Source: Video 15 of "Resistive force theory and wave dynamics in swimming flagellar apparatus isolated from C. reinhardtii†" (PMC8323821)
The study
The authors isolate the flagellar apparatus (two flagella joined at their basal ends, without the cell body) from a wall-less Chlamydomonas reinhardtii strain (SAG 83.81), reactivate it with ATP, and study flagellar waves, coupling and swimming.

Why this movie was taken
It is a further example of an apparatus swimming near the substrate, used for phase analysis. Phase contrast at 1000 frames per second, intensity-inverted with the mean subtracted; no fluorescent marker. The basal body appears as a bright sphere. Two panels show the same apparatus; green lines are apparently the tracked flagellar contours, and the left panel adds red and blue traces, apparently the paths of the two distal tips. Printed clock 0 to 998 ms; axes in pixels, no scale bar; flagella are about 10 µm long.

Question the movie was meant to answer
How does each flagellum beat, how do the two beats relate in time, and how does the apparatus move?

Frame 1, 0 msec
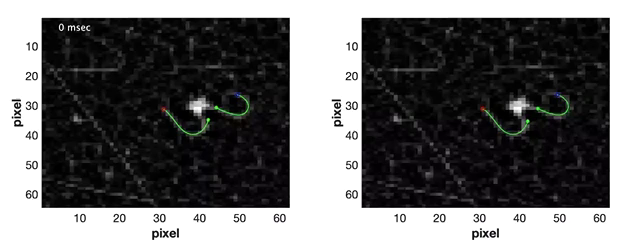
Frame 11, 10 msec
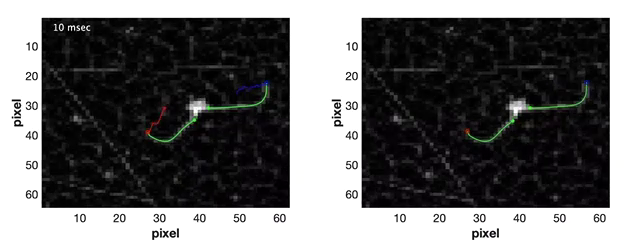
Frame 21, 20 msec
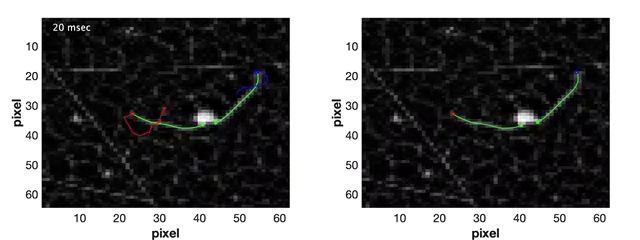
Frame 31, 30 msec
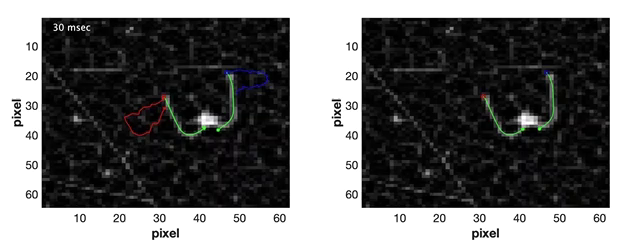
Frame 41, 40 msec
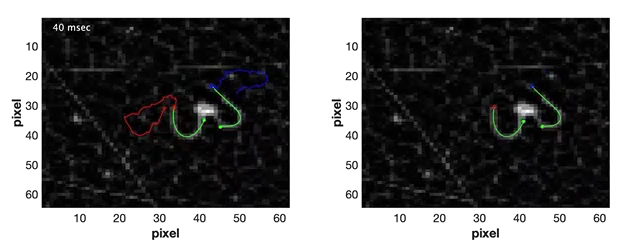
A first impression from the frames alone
Axonemes still joined at the base slip through each other's phase continuously, without locking. The frames show the two flagella in step near 45, 265, 515, 738 and 955 ms and about half a beat apart in between. The mean rates are about 27.3 and 23.0 Hz, so the faster flagellum gains one beat roughly every 235 ms. The extended flagella trace to similar lengths (for example near frame 457), so unequal length is not an obvious cause. Distal striated fibres and hydrodynamic coupling would be expected to hold a mismatch of only about 4 Hz in an intact cell. The inference is that mechanical coupling through this base is weak or altered, although the basal bodies are still physically joined and recoil as one. Isolation damage, calcium or ATP conditions, and intrinsic cis/trans differences are all possible and cannot be separated here.

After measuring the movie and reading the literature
Isolated paired flagella drift without locking
In this one-second recording, two algal flagella still joined at their base but stripped of the cell beat at different steady rates and keep sliding past each other instead of locking, which is what the authors already reported for the same recording.

The movie shows two Chlamydomonas flagella still joined at their basal bodies, freed from the cell and reactivated with ATP. The first reader saw them slide continuously through each other's phase. I re-traced the plotted contours in every decoded frame, and that is what happens in this one apparatus over one second. The slower flagellum beats at 23.1 Hz and the faster at 27.3-27.4 Hz. Their phase difference grows at 4.2-4.3 Hz, strays from a straight line by about 0.05 cycle, and over 100 ms windows the drift stays between 2.5 and 6.2 Hz. By the distal angle they come into step near 254, 503, 720 and 934 ms, 11-21 ms before the reader's times; a mid-length signal gives less even intervals, 186-251 ms. Lengths agree within 3% and tip identity is continuous. The reader's refutation test, plateaus with abrupt slips, came out negative.

It repeats in the only other tracked recording, Video 1: 22.4 and 26.4-26.5 Hz, although the drift there slows to 1.6 Hz in places. So 2 of 2 tracked apparatuses drift. I had no locking apparatus to compare.

None of this is new. Supplementary Fig. S5 analyses this same recording with 27 and 23 Hz spectra and diverging phases, and draws the phase-drift condition. Fig. 4 does so for Video 1. Abstract and section 3.2 say that neither basal nor hydrodynamic coupling overcomes the mismatch, and Table 1 lists ten of ten mismatched.

The interpretation is partly supported. Coupling weak relative to the mismatch follows from the drift. That isolation altered it is untested: no movie here shows the fibres, calcium effects or cis/trans identity. For it: intact cells lock flagella whose separate rates differ by about 20 Hz, with basal coupling put at 40 Hz or more. Against it: the source cites intact cells with 10-30% mismatch that drift, and isolated apparatuses that mostly beat in synchrony.

One step goes beyond the paper, which calls the coupling not estimable. Fitting drift rate against phase difference gives 0.8-1.3 Hz here and 1.3-1.75 Hz in Video 1. Eight of the 12 fits in a check pass p<0.05 uncorrected, but simulations without coupling return up to 1.5-1.7 Hz, so zero is not excluded. That is a weak lead, not a result. The finding is real, and already published for this recording.

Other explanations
(1) Tracking swap: about 1%; tips and contours continuous and the paper's own analysis gives 23 and 27 Hz. (2) Intermittent locking with abrupt slips: about 3% here; 100 ms slopes never under 2.5 Hz. Video 1 counts slightly for it: stretches down to 1.6 Hz over 100 ms, but no lock. One second cannot exclude rare locking. (3) Unequal length causing the mismatch: about 5%; medians agree within 3%. (4) Cis/trans identity causing the mismatch: plausible, about 60%; reactivated models give trans 30-40% faster, more than the 17% here; no eyespot, untested. (5) Weakened fibres, low calcium (EDTA in buffer) or ATP level: plausible, untested, cannot be separated. (6) Strong coupling just below the mismatch: about 5%; drift would be far more uneven.

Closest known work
PMC8323821 (source, opened): nearest; same recording, same finding, same Adler reading. What is left: only a loose coupling fit. PMC3973360 (opened in passages): intact cells; one cell's cis and trans alone beat at 57 and 80 Hz, yet both together at 63 Hz. PMC11098555 (opened in passages): intact cells, lower limit of about 40 Hz on basal coupling, an order above hydrodynamic coupling. Hyams and Borisy, not opened, as cited by the source: over 70% of anchored isolated apparatuses beat synchronously, with changes between states; this speaks against isolation always destroying synchrony. PMC7616080 and PMC4113993, abstracts only: antiphase locking in ptx1; hydrodynamic locking of separate Volvox cells.

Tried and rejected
Two-mode shape phase lost a red cycle, dropped for Hilbert phase. Early crops that included or cut the figure border failed. Adler fit with six signals in two movies, surrogates and simulations, repeated with corrected aspect in the main movie only. Simulated 5 Hz coupling, which should lock, gave unreliable fit values. The fitted phase of fastest drift is not consistent: in this movie 0.24-0.39 for five signals but 0.85 for the first shape mode, whose sign is arbitrary; 0.13-0.23 in Video 1. Searches for another isolated-apparatus coupling paper found only the source.

